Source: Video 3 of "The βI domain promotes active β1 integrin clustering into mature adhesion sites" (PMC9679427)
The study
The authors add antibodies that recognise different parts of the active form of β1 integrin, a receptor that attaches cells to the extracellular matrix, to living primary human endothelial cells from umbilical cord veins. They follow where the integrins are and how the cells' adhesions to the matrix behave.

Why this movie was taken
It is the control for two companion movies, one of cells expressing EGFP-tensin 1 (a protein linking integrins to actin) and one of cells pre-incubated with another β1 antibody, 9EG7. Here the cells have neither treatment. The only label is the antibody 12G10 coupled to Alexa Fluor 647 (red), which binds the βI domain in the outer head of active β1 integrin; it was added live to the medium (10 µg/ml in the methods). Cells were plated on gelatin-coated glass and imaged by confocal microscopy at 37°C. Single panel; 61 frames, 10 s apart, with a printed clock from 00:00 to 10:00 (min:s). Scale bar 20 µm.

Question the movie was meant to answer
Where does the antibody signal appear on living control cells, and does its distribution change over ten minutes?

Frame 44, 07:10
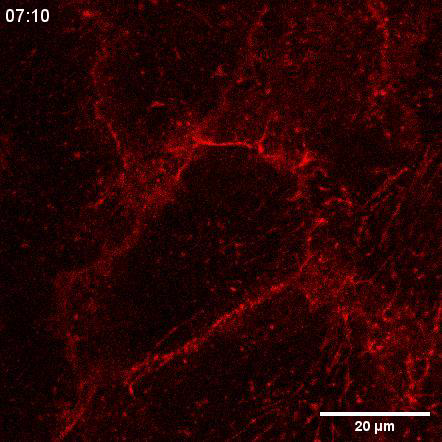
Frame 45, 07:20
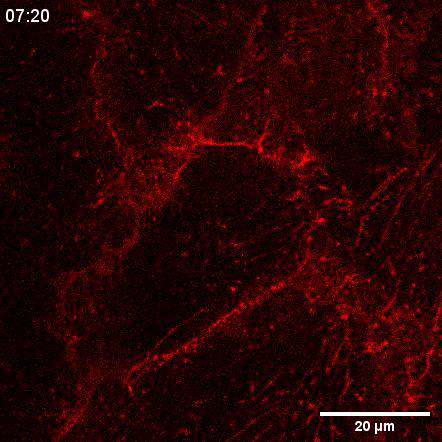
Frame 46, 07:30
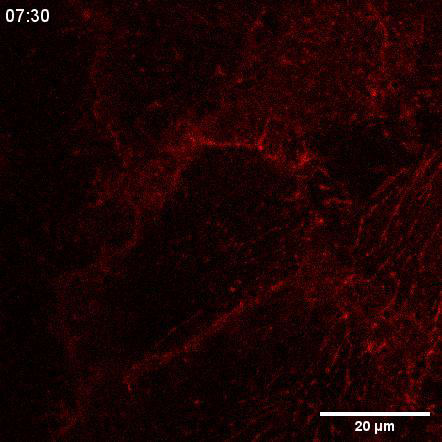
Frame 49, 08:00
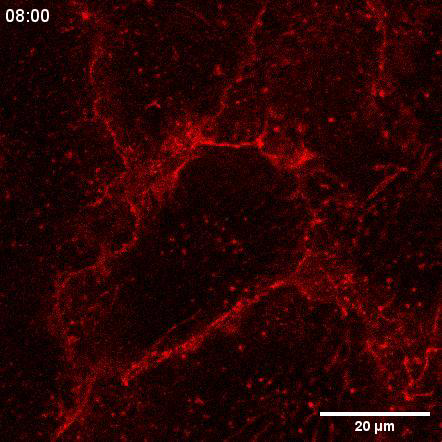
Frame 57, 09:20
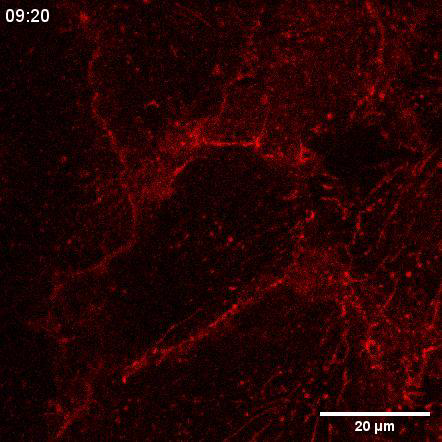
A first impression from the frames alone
One cell turns diffusely 12G10-positive late, while its neighbours clear. Seen: early on (00:00-02:10) this cell is mostly dark with fine streaks, like its neighbours, and haze sits mainly at borders and overlaps. By 07:10-09:40 it carries the broadest haze in the field, roughly bounded by its own contacts, while the central cell, the left cells and the dark zone beside it are much darker. The difference survives the dim frame 07:30 and the level change at 08:00. Inference: this cell may expose more active β1 integrin on one membrane face, let antibody under it more easily, or be thinner so that one section spans both membranes. 12G10 can stabilise the active form, so a cell-specific response to the antibody is possible. Stage tilt alone should not stop at a cell border. The notes treat haze as sheet-wide and do not explain this difference.

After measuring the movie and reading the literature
One cell's late glow follows the focus
One endothelial cell does look hazier than its neighbours under a live integrin antibody, but the difference starts early, grows mostly because neighbours dim, and collapses each time the image plane jumps, so it is probably focus rather than a late response.

The antibody 12G10 marks active beta1 integrin. The first reader saw one cell become diffusely positive late while its neighbours cleared. Two tests that would settle why, a z-stack with a membrane dye and a non-activating antibody, do not exist here. The contrast is in the pixels; the late switch is not supported.

I outlined the upper-right cell and four neighbours, corrected drift and used a low percentile so that streaks and dots drop out. The cell exceeds its neighbours in 16 of 16 frames 44-59, by 1.65 to 2.5 times, with a step at its left contact. But its own display brightness is near 40 from about 01:10 and 38-39 late, while the neighbours fall from 44 to 18. The ratio is 1.4 within a minute and 1.8 by 04:00. Display gain and bleaching are unknown, so the ratio is the safer number.

That ratio is a sawtooth. At 3 of 3 jumps of the image plane (frames 28-30, 48-49, 59-60) it falls within 10-20 s. At all three, three right-hand regions dim, two left-hand regions brighten and dots in the central cell sharpen. Frame-to-frame changes agree with a separate right-hand cell (rho 0.81; best shifted alignment 0.38). A tilted, uneven sheet crossed by a moving section predicts this; a response private to one cell does not. The step at the contact says that cell shape or membrane content also matters. That the membrane is basal is inference.

The peer-review file supports focus directly: a reviewer complained of the changing focal plane in this movie, and the authors replied that a perfectly stable plane was impossible. Fig 3A's 10 min panel shows nothing special in this cell.

Several results count against a pure focus account. Streak coherence was a poor focus ruler. The ratio peaked in two of three dim frames, not frame 17. Matched by the second cell, a 1.4-fold rise remains; matched by dot sharpness, the ratio still climbs from 1.18 to 2.17, although dots also change as antibody is taken up. Video 2 gives one partial repeat, with the opposite sign against field brightness.

So focus with tilt explains the late appearance best, at about 80%. A stable difference between cells probably lies underneath; Fig S1 shows unequal 12G10 between cells in a wider field. Whether this cell truly keeps more active integrin is untested. Searches found no matching report. What I add to the source paper is one measured example of its admitted focal instability resembling a cell-specific response.

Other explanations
Contributors may overlap. 1) 12G10-induced, cell-specific gain of active beta1 (about 5%). For: contact-bounded haze, residual rise. Against: reversal at 3 of 3 jumps, no rise of UR in display units, 2 other right-hand regions move with it. 2) Stable difference in thickness, basal area or beta1 content (about 60% as contributor). For: UR exceeds nb from about 00:30; other fields show unequal cells (Fig S1; Video 2). Against: untested here. 3) Stage tilt as contributor (about 60%; alone about 10%). For: left-to-right order of changes. Against alone: step at the left contact. 4) Faster loss of haze or free antibody from neighbours than UR (about 35% for the residual rise). For: nb 44 to 18. Against: gain and focus are not separated. 5) Better antibody access below UR (about 8%). Against: near plateau by about 01:10. 6) Gain or bleaching alone (about 3%); a uniform gain cancels in the ratio. A fixed display offset of 3 or 6 keeps all the falls.

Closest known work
Nearest: PMC9679427 with its review history (opened in passages): same movie, 12G10 outside adhesions, focal instability admitted. Not in it: per-cell haze measurement. What is left as new is only that measurement, showing that this one-cell contrast collapses at 3 of 3 plane jumps. PMC11795292 (opened in passages): nanowires carrying 12G10 act on apical beta1 integrin in epithelium; different cells and readout. PMC11861568 (not opened, listing only): beta1 activation sensor in living cells. Five searches listed no report of one endothelial cell turning 12G10-positive.

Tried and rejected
Fixed outlines replaced by drift-corrected ones. Streak coherence failed as a focus proxy. Dot-sharpness matching did not flatten the ratio. My first statement that the ratio peaks in the dim frames is narrowed to 2 of 3. No repeated frames. Junction brightness was tried as reference but itself moves 1.1 to 1.4-fold at the jumps, so it is not neutral. Common steps in Videos 2 and 3: Pearson 0.60, driven by frames 17-18; Spearman 0.16, p 0.23; no claim. Tilt was underrated at first and raised after a check.

